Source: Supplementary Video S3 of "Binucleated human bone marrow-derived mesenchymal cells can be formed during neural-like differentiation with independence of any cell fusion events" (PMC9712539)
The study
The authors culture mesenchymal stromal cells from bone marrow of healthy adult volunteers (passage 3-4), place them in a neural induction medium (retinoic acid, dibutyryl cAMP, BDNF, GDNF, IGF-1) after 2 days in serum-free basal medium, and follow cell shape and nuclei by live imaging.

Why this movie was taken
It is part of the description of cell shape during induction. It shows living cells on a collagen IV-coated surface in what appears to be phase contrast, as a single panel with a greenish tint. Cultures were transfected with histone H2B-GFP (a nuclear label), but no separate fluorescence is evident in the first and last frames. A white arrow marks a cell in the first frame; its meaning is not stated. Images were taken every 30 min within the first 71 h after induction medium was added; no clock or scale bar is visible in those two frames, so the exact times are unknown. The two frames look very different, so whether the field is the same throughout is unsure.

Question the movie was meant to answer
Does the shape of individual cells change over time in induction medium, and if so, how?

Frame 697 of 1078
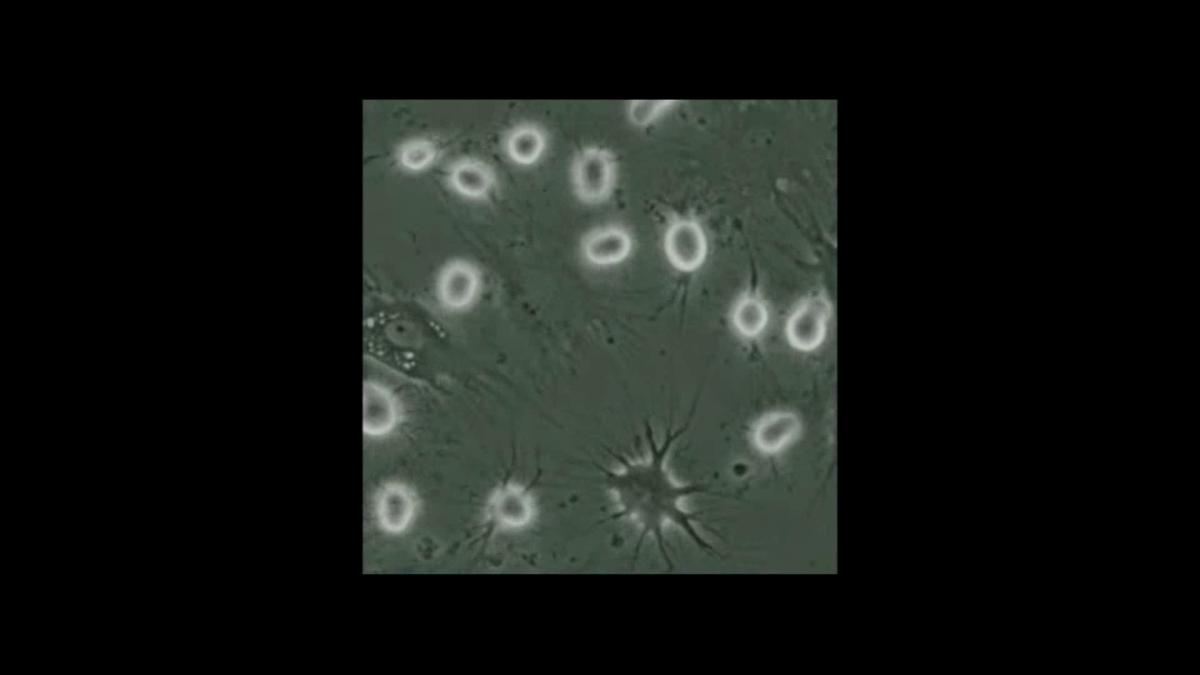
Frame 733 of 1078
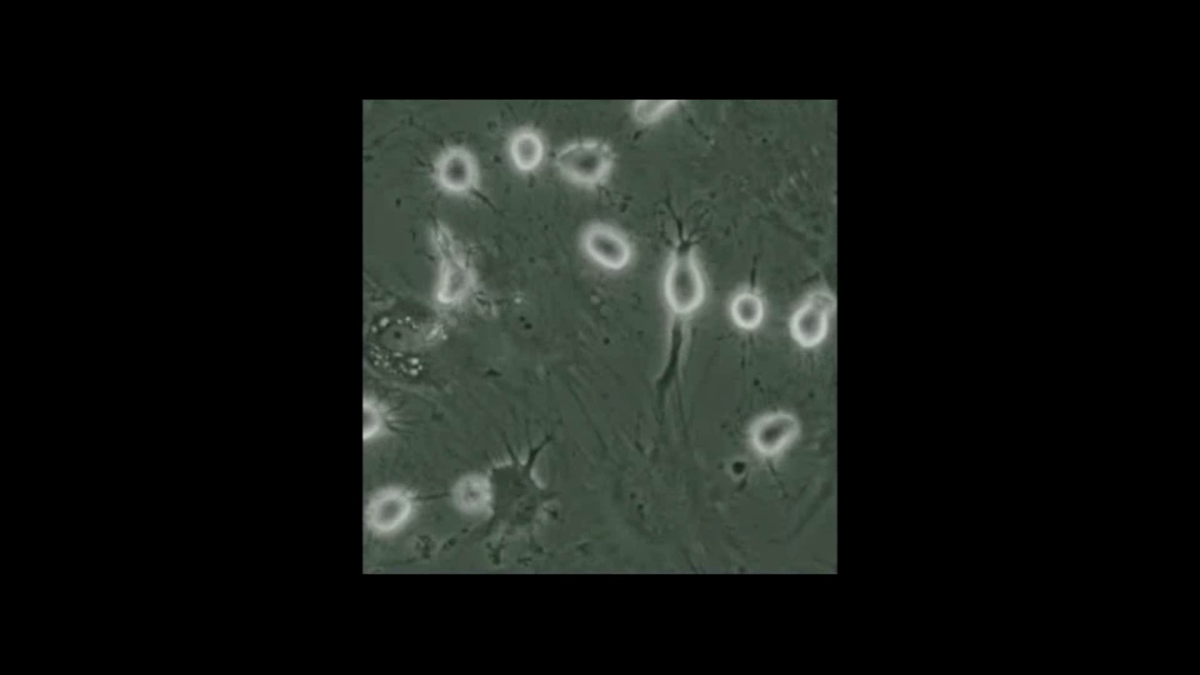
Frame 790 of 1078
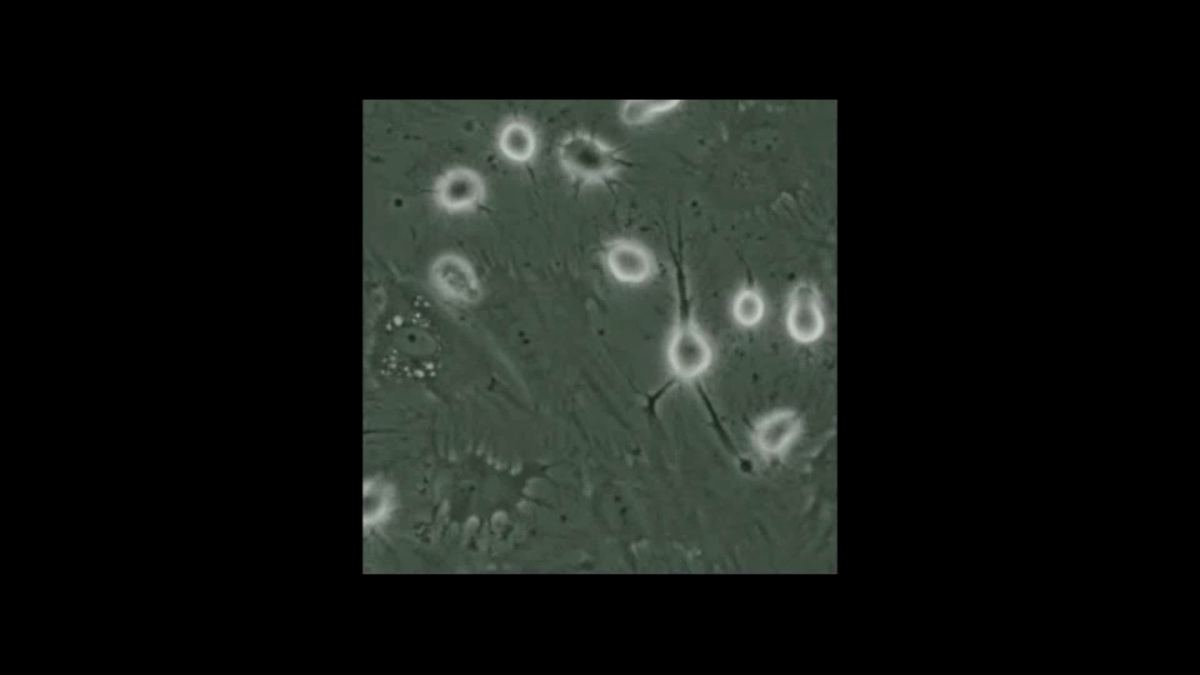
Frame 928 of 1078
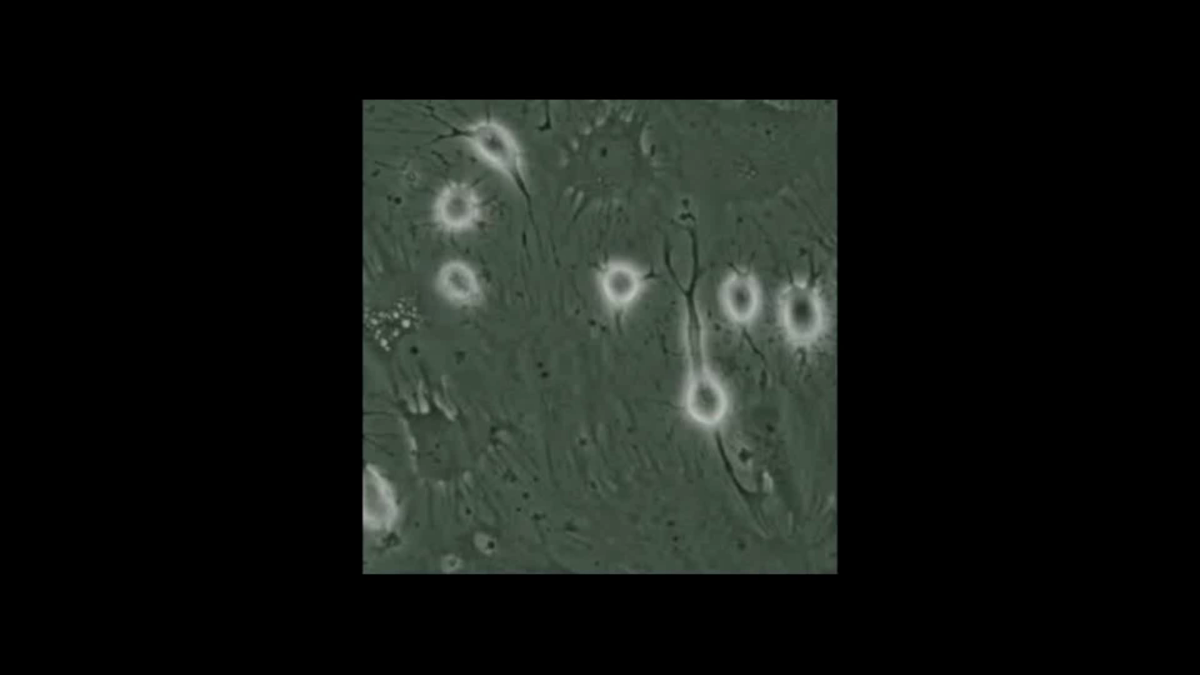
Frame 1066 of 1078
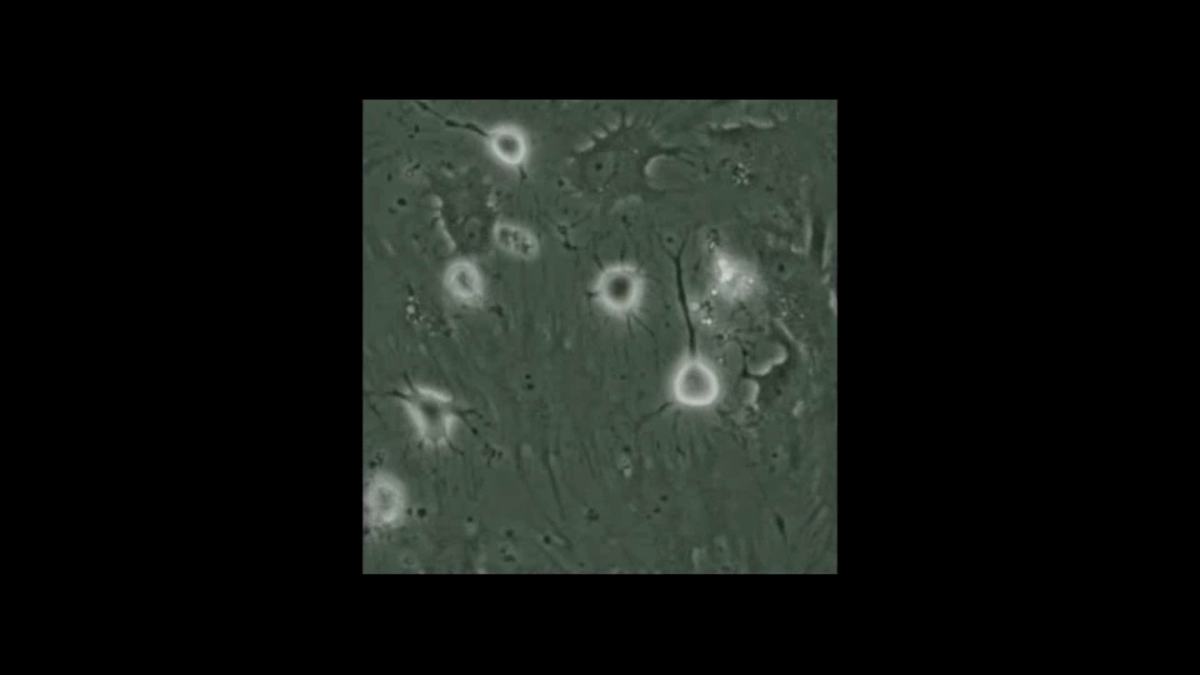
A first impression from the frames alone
A cell compact for about 40 h polarises and then shuttles its body both ways between anchored poles. Frames: the cell stays compact until about frame 689, grows branched processes at both poles, and drops to a fork by frame 790. It climbs back (frames 831-862), descends again (frames 893-928) and later rises and falls with smaller amplitude. Established: migrating neurons move the soma in jumps within a leading process. Inference: the reversals fit a tug-of-war between anchored poles or alternating cortical contraction better than one fixed leading pole. Losing the long lower process around frames 985-1047 does not send the body upward, which weakens a simple elastic tug-of-war.

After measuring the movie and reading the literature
Neuron-like cell's body slides between its two arms
A human bone marrow cell that had stayed round for about 41 hours grew an arm at each end, and its body then moved down and up several times over tens of micrometres while its upper arm lengthened and shortened; what moves it was not tested.

What is not known comes first: no force, adhesion or cutting test can be run on these movies, so the cause of the movement stays open.

What is seen is solid. A mesenchymal cell rounded up in neural induction medium and stayed compact for about 41 h (step SD 4.2 px). It then grew processes up and down, and its body dropped from y 148 to 264, climbed to 225, fell to 306, rose to 267, fell to 304, rose to 260, fell to 304 and rose to 274 (the 306 is read by eye). At about 0.44 um/px, legs after the first drop are 13-35 um. Drift is negligible and S14, which shows the same cell, repeats the trace. The first reader's observation holds, except that the late swings are not smaller than the first climb.

"Between anchored poles" holds in part. The upper tip moves almost independently of the body and the upper process takes up the change in length, but the tip wanders too. The lower contact was judged by eye. When the long lower process disappeared the body kept going down, although short neurites had replaced it.

The tug-of-war gained no support from the one test available. From f797 on, turns, range and pull toward the middle are all what the same steps give in shuffled order. A strong restoring pull would have been detected in 94% of simulations, a weak one in 15%. A plain random walk along the process axis is therefore a live rival.

S14 gives the H2B-GFP view the reader asked for. The nucleus roams while the cell is round and then sits mainly to the right, slightly low. It is slightly below centre before 13 of 14 upward and 19 of 19 downward steps and does not predict direction. This is one cell, without a registration check; the first descent alone fits a leading nucleus. Fig. 7's nucleus-at-the-front cells are round migrating ones.

Of four process-bearing cells tracked, one shuttled repeatedly, one (S4) reversed once, apparently after a new process met a neighbour, and two did not. No rule for the culture follows.

Fig. 2 prints the half-hourly images of this cell without naming the motion. The authors later described S4 as oscillatory nuclear movement along the polarity axis, and pole-to-pole reversal is known on microlanes. This is a measured new case of a known kind.

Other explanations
1. Plain random walk along the track, no tug-of-war: about 20%. For: turns, range, SD and restoring pull match shuffled steps. Against: nothing measured; weak or medium pulls would be missed.

2. Pulled by the flat cell at lower right: about 15% as main cause. For: the deepest dips (f881-889, f1039) lean towards it. Against: the first reversal (f797-839) comes before its close approach, and S4 reverses without such a cell at hand. Not quantified.

3. Intrinsic contraction clock: about 5-10%. Against: spectral peak no stronger than shuffled (p=0.58, a check, with f881-889 interpolated). 33 steps cannot exclude a noisy clock.

4. Nucleus sets direction: about 5%. Against: in S14 the axial offset of the nucleus does not predict the next step (Spearman 0.02, p=0.91); it lies slightly below centre before 13 of 14 upward and 19 of 19 downward steps. After polarisation it sits mainly to the side (mean 11 px right, 5 px down), so "trails during climbs" holds only weakly. GFP-phase registration was not checked and one late image was mis-tracked. The first descent, with the nucleus 12-14 px below centre, fits a leading nucleus.

5. Drift, focus or splices: under 2%.

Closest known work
Nearest: PMC10848534 (opened by passages). The same authors say in one sentence that this paper's Fig. S4 and Video S4 show oscillatory nuclear movement along the axis of polarity, like interkinetic nuclear migration. Same: two-way motion along the axis in this culture. Left as new: a measured trace in S3, upper tip followed separately from body, a randomness test that gives no support for oscillation in the S3 cell, and nuclear position unrelated to direction in that cell.

PMC7153896 (opened by passages): cells on microlanes move pole to pole quasi-periodically. Differs: whole-cell crawling in printed lanes.

PMC8187441 (opened by passages): earlier time-lapse of round cells growing neurites; no body reversals in the passages read.

PMC11790904 (abstract only): leading-process extension, membrane tension and somal translocation in neurons.

PMC4231986 (abstract only): multipolar neurons move erratically while extending and retracting processes.

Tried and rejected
Periodic oscillator: not above shuffled steps. Restoring pull or confinement: not detected, low power. Faster climbs than descents: 12.1 against 9.6 um/h, p=0.34. Nucleus leading: no relation. Sheet movement: no correlation, two patches weak. Template matching of S14 to S3 and of S3/S4 inside S1 failed; S14 was aligned by the body track. The first image cut counted compression keyframes (173) and was redone (130). The a check turning points interpolated f881-889; a check redid them with eye readings. The turn counter omits the f797 start and f839, in data and shuffles alike. The S4 tracker lost the last images.

